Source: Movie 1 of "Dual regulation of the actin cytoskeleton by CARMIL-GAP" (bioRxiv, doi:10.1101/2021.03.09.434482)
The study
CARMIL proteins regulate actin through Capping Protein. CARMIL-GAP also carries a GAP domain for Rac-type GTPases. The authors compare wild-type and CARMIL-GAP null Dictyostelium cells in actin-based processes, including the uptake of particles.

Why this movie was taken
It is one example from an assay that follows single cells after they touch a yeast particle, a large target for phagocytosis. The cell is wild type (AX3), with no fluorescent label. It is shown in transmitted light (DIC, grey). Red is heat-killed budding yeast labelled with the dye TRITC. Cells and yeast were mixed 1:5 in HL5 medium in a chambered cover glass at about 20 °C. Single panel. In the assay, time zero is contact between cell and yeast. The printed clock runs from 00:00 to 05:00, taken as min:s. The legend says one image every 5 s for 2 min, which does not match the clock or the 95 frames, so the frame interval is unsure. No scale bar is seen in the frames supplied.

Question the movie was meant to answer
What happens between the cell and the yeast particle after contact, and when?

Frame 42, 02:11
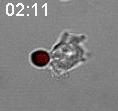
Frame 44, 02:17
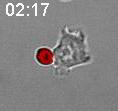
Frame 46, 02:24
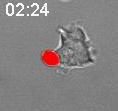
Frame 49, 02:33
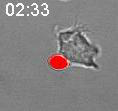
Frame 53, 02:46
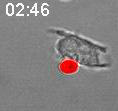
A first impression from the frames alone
After expulsion the yeast is carried along the outside of the amoeba from one end to the other, then shed. Seen: at 02:08 the yeast hangs off one side of the cell, and by 03:08-03:15 it sits at the opposite end. Judged by eye, it moves in one overall direction by more than two yeast diameters, while the cell centre ends close to where it began. It keeps going the same way after 02:59, when the cell body shifts the other way. Directional progress stops at about 03:15, when the hold narrows, and the link breaks by 03:24. The notes describe the steps but not this whole traverse. Known: particles bound to the surface of motile cells can be moved by cortical flow, usually rearward relative to the front. Inference: the yeast may ride a moving adhesive patch of cortex or roll over the cell, as a way of clearing a particle that failed uptake. Part of its path (02:33-02:49) is toward the extending end, so simple rearward capping does not explain all of it. The cell sliding under a tethered yeast could explain some of it.

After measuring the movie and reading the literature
Expelled yeast crosses over amoeba, then is shed
In one filmed event, an amoeba that had pushed a yeast particle back out kept hold of it, and over about a minute of clock time the yeast passed from one side of the cell to the other, probably over its top while the cell changed direction, before coming loose.

A wild-type Dictyostelium cell takes in a yeast, pushes it out at about 02:08, and does not let go. The first reader said the yeast then travels along the outside of the cell to the opposite end before being shed. Tracking confirms this in the one expulsion on film. Why it happens is untested: there is no cortex marker, no 3D data and no second event.

Between frames 41 and 62 the yeast moves 50 px, 2.9 of its diameters, while the cell centroid ends 14 px from where it began. In the cell frame the shift is 52-55 px and the bearing turns by 141-143 degrees, whichever of four segmentation thresholds is used. That is about 15 um. The clock gives 67 s; a 5 s interval would give 105 s.

There are two parts. In frames 41-54 the yeast is dragged along the edge while the cell elongates the same way. In 54-60 the cell mass shifts left by 20 px, the yeast goes right by 18 px, and the bearing turns by 100 degrees. So the switch of ends comes mostly as the cell changes direction. A turn as fast, 102 degrees in six steps, also occurs during the first uptake, so speed of turning is not special to the expelled yeast; the large net shift is.

Focus adds a vertical path. Yeast sinking in Movie 2 shows what above, in and below the optical slice look like. By that standard the yeast in Movie 1 starts near the glass, rises into the slice, lies above it in frames 56-59, and is back on the glass by frame 64. The rest of the cell stays sharp. I infer that it passed over the thin right-hand part of the cell. The main rival for these frames is a second, aborted cup; the yeast's edge is softer than in the first uptake, but only narrowly.

The simplest cause is that a bound particle is left at the rear of a cell that reverses, as reported for dorsal beads (PMC5636814). Against a purely passive version, the yeast also moves over the substrate. Active carriage is neither shown nor excluded. Medium flow is unlikely.

The paper calls this a failed event and times separation. Fig. 5 prints stills from before and after the traverse without comment, and Fig. S4 shows fixed cells only. Failed uptake of yeast and dragging of stuck cargo are known. This is a real, ordinary-looking event of a known kind. Its use is modest: in this event time to separation includes a hold of about 75 s of clock time after expulsion (02:08 to about 03:24).

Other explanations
(1) Active carriage by a moving adhesive patch or cortical flow, about 20%. For: the yeast moves more than the cell centroid in 41-54. Against: surface beads did not move with cortical flow on detached cells (PMC12849310). Block matching of cell texture is biased to zero and decides nothing.
(2) A second, aborted uptake by the lamella that spreads around the yeast in 55-59, about 20% as the main cause. For: the yeast is inside the 2D outline; sweep speed and dimming match the first uptake. Against: softer edge and darker rim than in that uptake, by a narrow margin in slope. It could also accompany the main explanation.
(3) Rolling. In frames 41-54 the long axis changes by about 6 degrees net (swinging by about 35), where in-plane no-slip rolling over the 19 px relative shift would give about 125 degrees; unlikely there. In 55-57 the outline is near round or badly fixed, so rotation in the fast phase cannot be read, and rolling over the top is open.
(4) Medium flow, under 5%: the released yeast nets 1.2 px in frames 64-75, with jitter and an 8 px excursion, and 2.6 px in 76-93.
(5) Stage or focus drift, under 5%: the cell stays sharp.

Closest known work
Nearest: PMC5636814 (opened, passages): beads on the dorsal surface of migrating Dictyostelium do not move relative to the substrate and collect at the rear. Same: a bound particle ends at the rear. Differs: no prior engulfment; here the particle also moves in the lab frame.
PMC12849310 (opened, passages): beads on detached cells show no net movement despite cortical flow. Differs: detached cells, 0.5 um beads.
PMC3022777 (opened, passages): Dictyostelium partly engulfs budded yeast, releases it and may try again; myosin II acts in cup retraction on release. Differs: no traverse described in the passages read.
PMC6364505 (opened, passages): Dictyostelium drags microparticles stuck to the membrane and may lose them by accident. Differs: no expulsion step or traverse in the passages read.
Left as new: only the sequence of expulsion, retained hold, traverse to the opposite end and release, in one event.

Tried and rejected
Block matching of cell texture against yeast motion: mostly 0-1 px steps, not decisive. Bearing sweep alone as the sign of a special process: rejected, since the first uptake sweeps as fast. Medium flow: unlikely from the released yeast. Stage focus jump: unlikely from level cell sharpness. In-plane rolling: unlikely in 41-54, unreadable in 55-57; my earlier use of a 100-degree turn over frames 46-60 is withdrawn. The top-of-frame spot as a drift marker gave broken values and was not used. Searches found no closer case; the search covers only open papers, so older work on surface particle transport could be missed.

